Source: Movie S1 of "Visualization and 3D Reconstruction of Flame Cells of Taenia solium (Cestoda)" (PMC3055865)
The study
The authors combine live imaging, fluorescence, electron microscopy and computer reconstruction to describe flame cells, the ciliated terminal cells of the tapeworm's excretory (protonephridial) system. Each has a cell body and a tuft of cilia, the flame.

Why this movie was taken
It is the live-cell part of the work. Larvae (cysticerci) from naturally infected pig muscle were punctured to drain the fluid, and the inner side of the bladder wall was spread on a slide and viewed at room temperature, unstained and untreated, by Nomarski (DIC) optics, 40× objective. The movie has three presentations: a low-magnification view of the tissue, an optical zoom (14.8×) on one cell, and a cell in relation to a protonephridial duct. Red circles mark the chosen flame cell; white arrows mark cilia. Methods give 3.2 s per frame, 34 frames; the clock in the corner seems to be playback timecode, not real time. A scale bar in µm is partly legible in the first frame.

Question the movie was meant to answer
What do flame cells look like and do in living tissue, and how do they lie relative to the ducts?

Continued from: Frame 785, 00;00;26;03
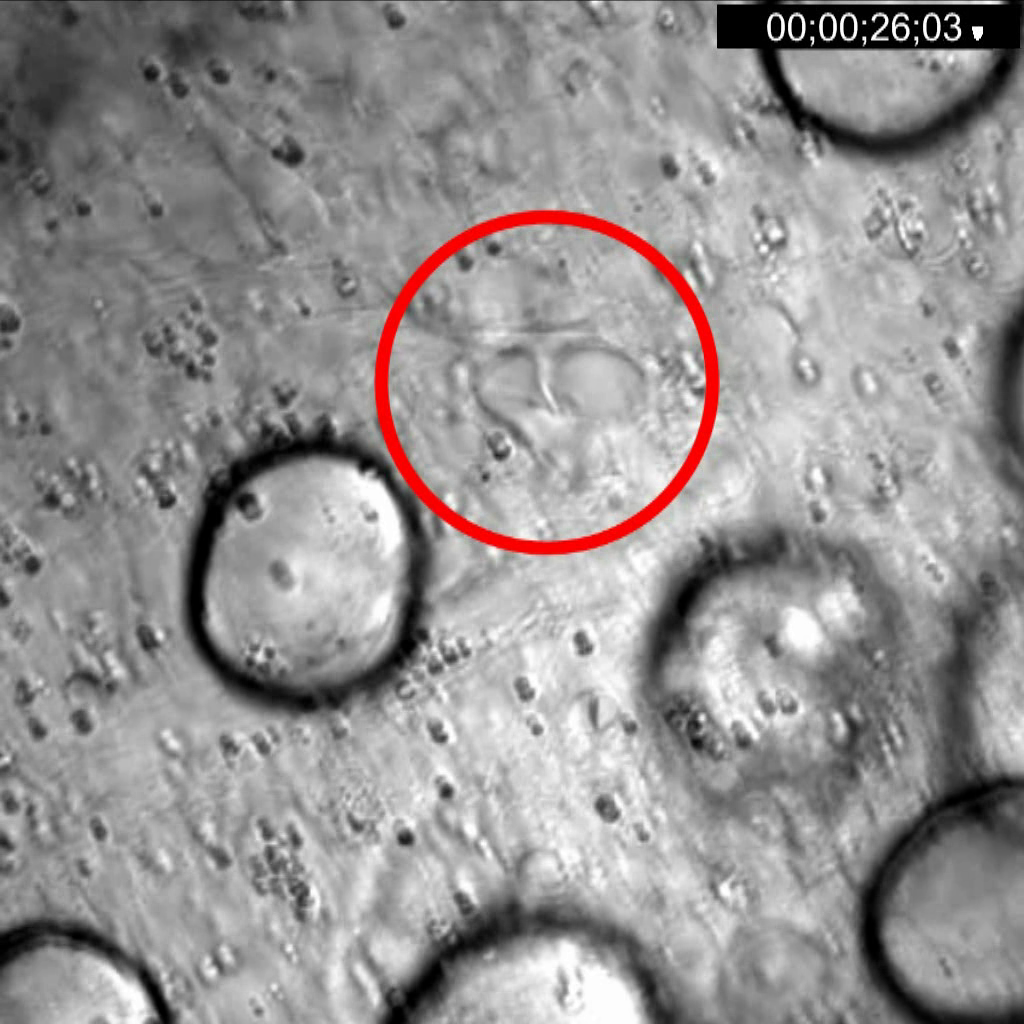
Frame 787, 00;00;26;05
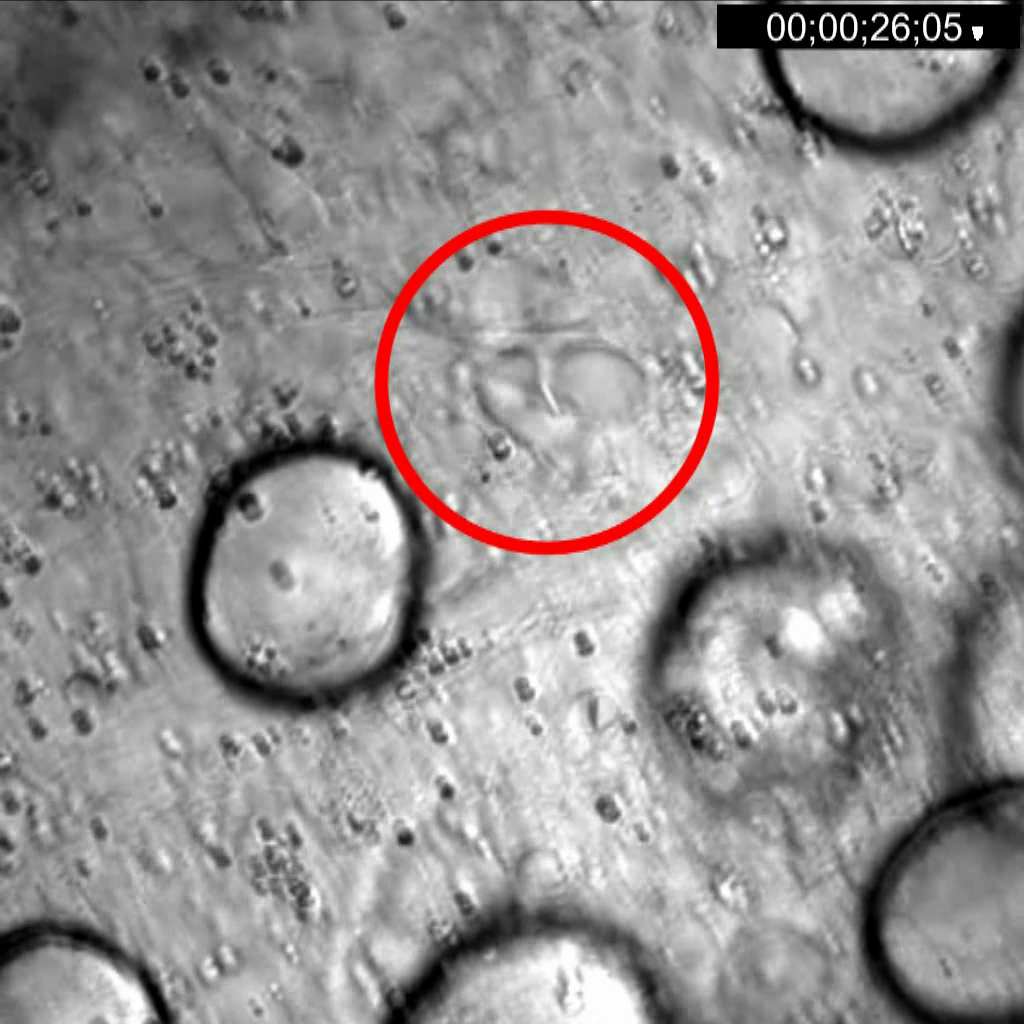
The contents of the wedge and of the compartment beside the smooth rounded body change in one step, so the cilia have probably swung to a new position. A pale patch appears in the compartment's lower part, toward the wedge's narrow end, and the wedge's long dark outer edge bows outward and loses contrast toward its far tip. The upright line, the rounded body, the granule beside the wedge and the corpuscle rims keep their form and place, and the wall hardly shifts, so drift or a general focal shift explains this poorly.

If a ciliary bundle lies in the wedge, bending cilia would redistribute its DIC contrast like this, while the steady upright line still fits a shared wall or tubule better than a flame. The step is one of the largest so far in this view, several times the change in the surrounding tissue, so compression cannot account for it. A single 3.2 s step shows no rhythm, and neither fluid flow nor an open passage into a duct is visible.

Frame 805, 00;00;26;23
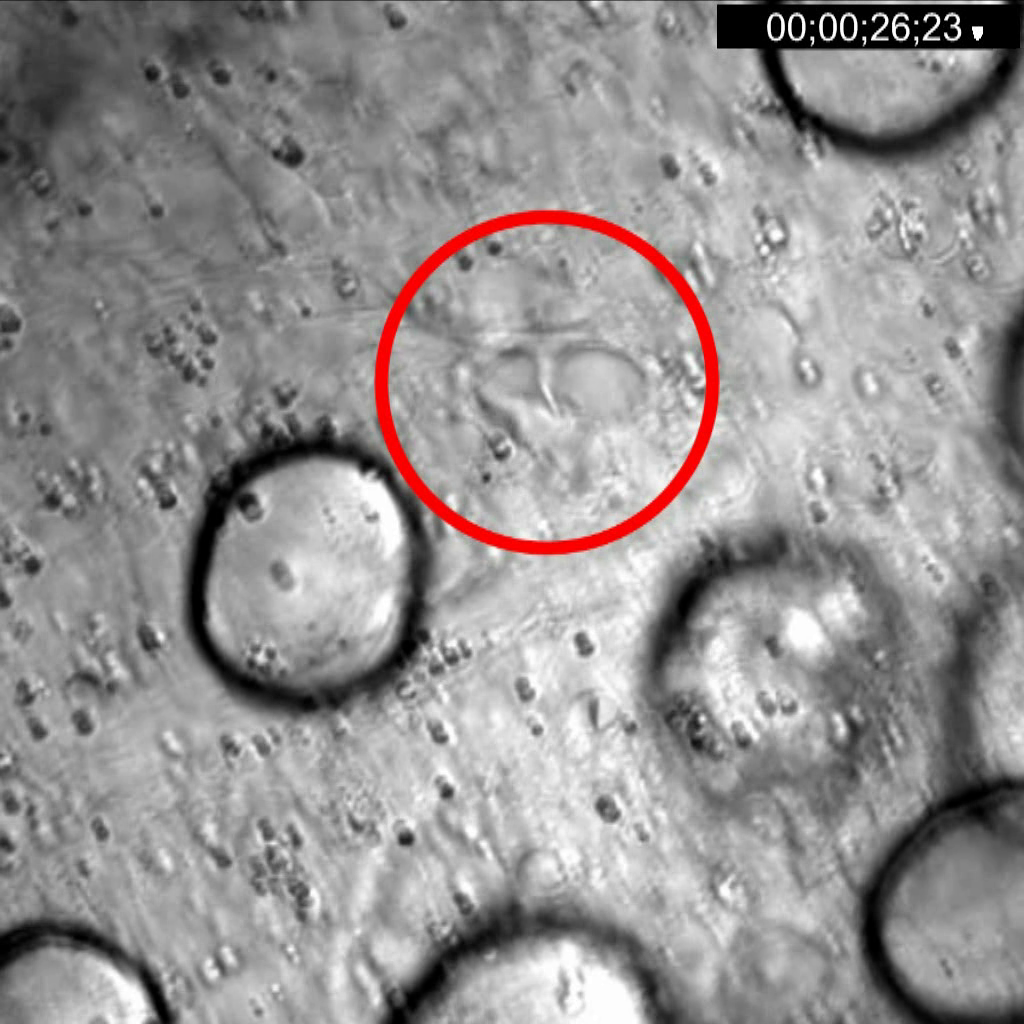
Cilia are probably moving beside the suspected duct, because the change here is local, abrupt and at least partly reversible. The compartment next to the smooth rounded body loses its pale patch and regains an oblique, pale lower border, cutting it to a smaller, flatter outline. Below it, the wedge's thin outer edge becomes a shorter, broader dark band bordered by a pale one. This appears in a single step and then holds, as expected if one 3.2 s sample replaced another and the cilia were caught in a different position. The upright line, rounded body, neighbouring granules and corpuscle rims scarcely change.

The oblique border returns without any refocusing nearby, which again points to ciliary bending. The flame probably lies along the wedge, with the upright line as a shared wall or tubule, though a flexing compartment membrane could look similar. The rounded body's constant size gives no measure of flow, and no open connection to a duct is visible.

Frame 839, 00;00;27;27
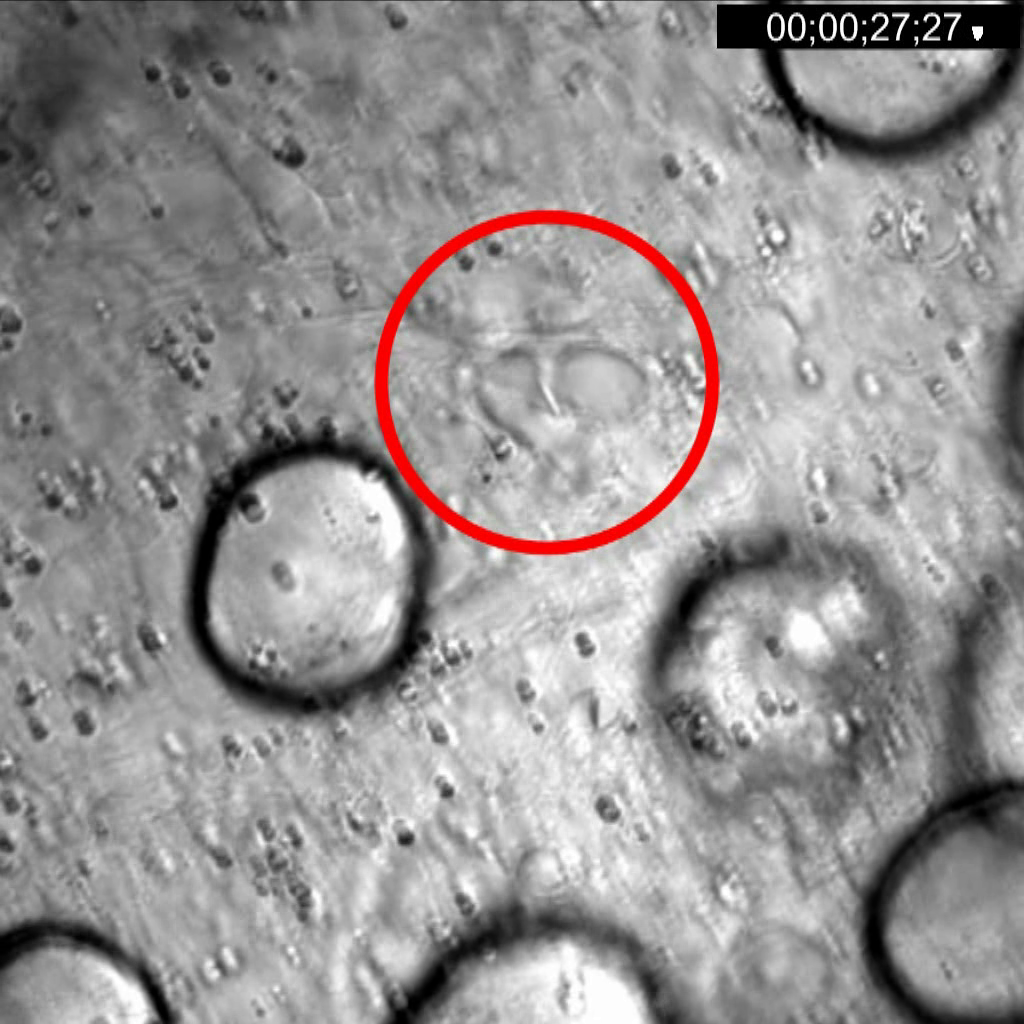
The cilia at the suspected flame-duct junction are probably still beating, because the wedge takes a different form at each new sample. Its broad dark band narrows in stages and, late in the interval, gives way to a thinner, longer edge curving down toward the neighbouring granule, while the compartment beside the smooth rounded body loses its oblique pale lower border and opens toward the wedge. This partly resembles the form that preceded the last switch, so the structure moves back and forth, which a one-way settling of the wall would not produce.

The upright line, the rounded body and the corpuscle rims stay put, so the line still fits a shared wall or tubule better than a flame. A few granule clusters outside the circle also change outline, and slight refocusing may contribute, but the wedge changes about three times more than the tissue around it. A passively flexing membrane, perhaps pushed by nearby cilia, could look similar. Widely spaced samples give no beat rate, and fluid flow and an open passage to the duct remain unseen.

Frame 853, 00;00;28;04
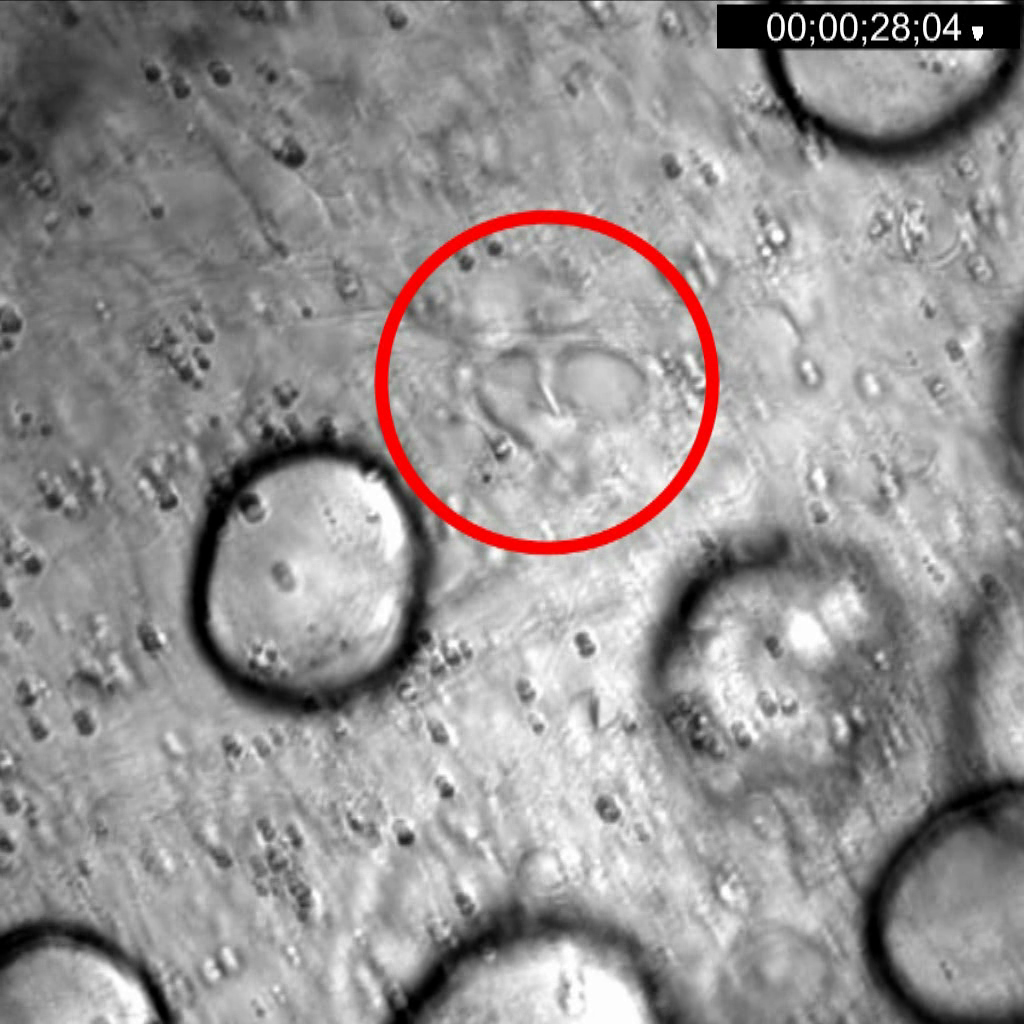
The flame cell and suspected duct show no biological change over this interval. The wedge keeps its thin, curved dark edge, the compartment stays open toward it, and the upright line, smooth rounded body, granules and corpuscle rims hold their form and place. The two frames are only seven playback counts apart and the clock stops at the end, so they probably show one held 3.2 s sample. This stillness is therefore no evidence that the cilia have stopped, and it neither adds to nor weakens the case for beating made from the earlier alternation of shapes.

That alternation still fits cilia bending inside the wedge, with the upright line as a shared wall or tubule, but a flexing membrane remains possible. The rounded body's unchanged size gives no measure of flow. An open passage from flame to duct has not been seen, so fluid transport here remains an inference from other flatworms.

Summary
In flatworms generally, a flame cell's ciliary tuft beats at the blind end of a tubule, helping to draw fluid through a filter and on into ducts. Here, the living bladder wall crept slowly as one sheet among probable calcareous corpuscles (00;00–10;28), slowing with time and with no sign of muscle shortening. Within the circle, one small tuft changed shape from 00;20 on at nearly every 3.2 s sample, in most samples far more than anything around it. After the zoom at 11;00 it appeared as a tapering bundle about 5–6 µm long, its broad end over a corpuscle's edge. It kinked, straightened and kinked again (11;00–16;10), then became diffuse by 16;20 while neighbouring rods, the corpuscle rim and the wall held still. Cilia bending together is by far the likeliest cause. At the suspected flame–duct junction (16;28–28;04), a wedge kept changing in the same back-and-forth way, most strongly at 23;03–26;23, while the upright line and a smooth rounded body beside it stayed steady. No fluid flow was seen.

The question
The movie answers partly. Appearance is clearest at 11;00–16;10, where the chosen flame is a narrow, tapering bundle; its cell body, nucleus and individual cilia are not resolved. Activity is well supported: the reversible shape changes from 00;20 to 16;20 are confined to the tuft, and those of the wedge from 16;28 to 27;27 stand out more modestly. Slow refocusing alters neighbours gradually and one way, so it does not explain them. Sampling every 3.2 s cannot give frequency or wave direction. The relation to ducts is least settled. The frames from 20;15 to 28;04 place a probable flame beside two smooth compartments and a pale line, but I cannot trace a lumen from flame to duct. Pumping remains an inference from other work, such as tracer filtration in planarians [PMC4500094].

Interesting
First, the first tuft's base overlaps a corpuscle's edge. Since corpuscles are reported to form inside ducts in *T. solium*, this could reflect mineral growing near a terminal cell, or merely two depths overlapping. My confidence is low; z-stacks with tubulin and calcium labels, compared with random placement, would test it.

Second, small rods of stacked, roughly half-micrometre units recur throughout the wall, and one ring of granules about 4 µm wide rearranged itself and appeared to shift 5–6 µm in about 20 s (within 04;10–08;00) while its neighbours stayed put. They could be parasite storage or mineral granules, some loose in fluid, or bacteria from the carcass. The banding is fairly certain, though focus alters it; the identity is unknown. Electron microscopy, DNA and lipid stains, and bacterial rRNA probes would distinguish these.

Third, the smooth rounded body at the junction keeps its size while the adjoining wedge changes. It could be a cell body, or a duct lumen in which inflow matches outflow. Confidence is low to moderate; a nuclear stain, fluorescent dextran and high-speed imaging with a dynein inhibitor would help.

